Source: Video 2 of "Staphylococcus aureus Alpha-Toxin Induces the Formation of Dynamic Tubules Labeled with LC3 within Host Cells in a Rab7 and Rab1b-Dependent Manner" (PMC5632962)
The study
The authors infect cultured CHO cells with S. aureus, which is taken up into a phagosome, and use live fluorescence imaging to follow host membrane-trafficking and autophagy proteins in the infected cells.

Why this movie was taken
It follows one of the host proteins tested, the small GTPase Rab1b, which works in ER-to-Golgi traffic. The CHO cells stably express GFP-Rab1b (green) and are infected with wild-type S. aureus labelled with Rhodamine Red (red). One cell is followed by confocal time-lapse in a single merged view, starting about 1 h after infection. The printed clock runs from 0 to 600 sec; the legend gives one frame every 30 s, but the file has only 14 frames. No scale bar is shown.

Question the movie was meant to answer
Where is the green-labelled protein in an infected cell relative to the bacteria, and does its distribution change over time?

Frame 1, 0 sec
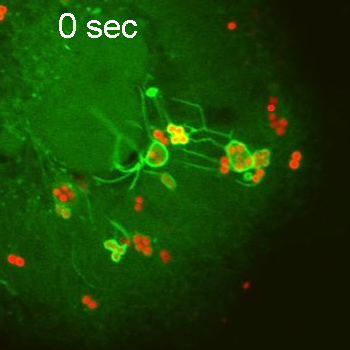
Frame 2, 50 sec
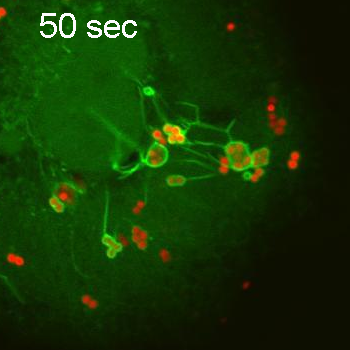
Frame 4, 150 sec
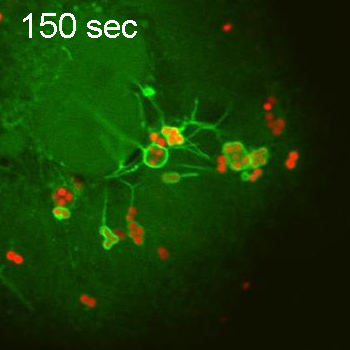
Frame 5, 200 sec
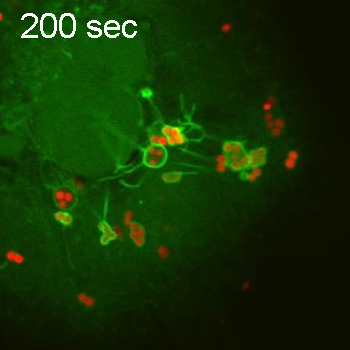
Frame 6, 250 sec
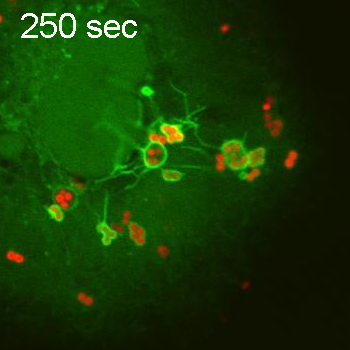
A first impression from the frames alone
Diffuse nuclear signal is strong for a prenylated Rab and questions the marker's identity or processing. Seen: the smooth nuclear area is as bright as nearby cytoplasm or brighter, most clearly from 350 sec. Established knowledge: Rab1b is mainly membrane-bound or held by GDI in the cytosol, whereas GFP-LC3 commonly gives diffuse nuclear and cytoplasmic signal. The background names a sister movie with GFP-LC3, and the match rests on the file number. Inference: this file could be the LC3 movie, or much of the GFP could be free, cleaved or unprenylated. Out-of-focus cytoplasm above or below the nucleus, or organelle exclusion from cytoplasm, could also contribute.

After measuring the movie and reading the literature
Green glow in nucleus of GFP-Rab1b cell
In the one cell followed, the nucleus glows more than nearby cytoplasm in all 13 frames of the movie; the paper labels this cell GFP-Rab1b, the source of the glow is untested, and its apparent rise over time is mainly a fading of the cell edge, probably by focus drift.

What cannot be decided comes first. No blot, fractionation, second marker or matched uninfected cell is available, so the cause of the nuclear signal is untested, and the evidence is one cell in one movie.

Rab1b is a lipid-anchored GTPase of the ER-Golgi route. A smooth, bright nucleus is therefore unexpected for GFP-Rab1b but usual for GFP-LC3. The first reader asked whether the file is mislabelled or much of the GFP is soluble.

The nucleus is brighter in 13 of 13 frames: 1.3-1.5 times the cytoplasm just below, 1.6-1.9 times that on its right, but only about 1.15 times the granular area on its left. The lower edge is sharp beside a dark rim, and a nucleolus-like patch is 8-18% dimmer. Haze alone would not draw these features, though haze and organelle exclusion affect the ratio.

The late increase is not nuclear accumulation. Against distant cytoplasm the ratio goes from 1.9 to 4.0, while on the right of the nucleus it goes from 1.74 to 1.62. Three of five edge bacteria boxes lose half or more of their red, a fourth loses 44% and a fifth 16%, while two central boxes rise. Tilt or focus drift is the likely cause.

Which protein is it? The same cell is printed as Fig 3D under GFP-Rab1b, and Movie S3 matches Fig 4C, so a simple file swap is unlikely. A mislabel at source stays open: the ratio resembles the one GFP-LC3 cell measured (about 1.5) and published EGFP-LC3 (1.8), whereas all six measurable GFP-Rab7 nuclei are below their cytoplasm. GFP-Rab1b nuclei vary in the paper: dark in Fig 5B, dim in uninfected Fig 3A, faintly filled in one infected Fig 3A cell, and filled with the S22N mutant.

I favour an overexpressed fusion with a soluble fraction or freed GFP, at about 60%. Plain EGFP being equal in both compartments and the dark Fig 5B nucleus count against it. Release of Rab1b by infection is possible but weakly supported.

The paper prints the nucleus; the passages read do not discuss it. Searches on Rab1b location and nuclear Rabs turned up no report of nuclear GFP-Rab1b in the openings shown, which is weak evidence. Users should note that figure, movie clock and legend imply about 250, 50 and 30 s per frame.

The image feature is real and its biology probably ordinary: a caution about overexpressed markers.

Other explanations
1. Cell is really GFP-LC3 and both Movie S2 and Fig 3D are mislabelled: about 18%. For: N/C resembles Movie S3 and published EGFP-LC3 enrichment of about 1.8; Fig 5B wild-type Rab1b nucleus dark. Against: legend and Fig 3D agree on Rab1b; Movie S3 matches Fig 4C by eye, so a simple swap of the two files is unlikely; one Fig 3A infected cell has a faint nucleus.
2. Mainly organelle exclusion, thickness or out-of-focus light: about 18%. For: ratio depends on place, from 1.15 to 4.0; edge bacteria fade. Against: sharp lower edge, dark rim, nucleolus-like dip; near-nucleus ratio steady. Best explains the late rise.
3. Infection releases Rab1b into a soluble nuclear pool: about 4%. For: Fig 3A uninfected nuclei look darker than one infected one. Against: unmatched images; near-nucleus ratio does not rise; the infected Fig 5B GFP-Rab1b nucleus is dark.

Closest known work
Nearest opened: PMC2843706 (passages read): EGFP-LC3 enriched about 1.8-fold in nuclei, EGFP equal. Same kind of measurement; differs in protein and cell type, no infection.
PMC4976911 (passages read): GFP-Rab1b at juxtanuclear Golgi and puncta; no nuclear pool in those passages.
PMC6337736 (passages read): GFP-Rab1b at ER-Golgi, dominant negative spread in the cytoplasm; no nuclear measure seen.
PMC9113199 (searched, no match for Rab1): not relevant.
PMC10145535, PMC9939007 (openings only): Rab1B N121I; Rab1A/B roles.
Left as new: only a measured nuclear excess in one cell labelled GFP-Rab1b.

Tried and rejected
First cytoplasm box ran into a labelled phagosome and first red boxes were largely misplaced; both were replaced. Nuclear accumulation over time rejected: near ratio is flat or falls. Simple swap of Movies S2 and S3 rejected by eye against Figs 3D and 4C. Movie S4 nucleus not used. Figure pixels were not available to scripts, so all figure comparisons are by eye.

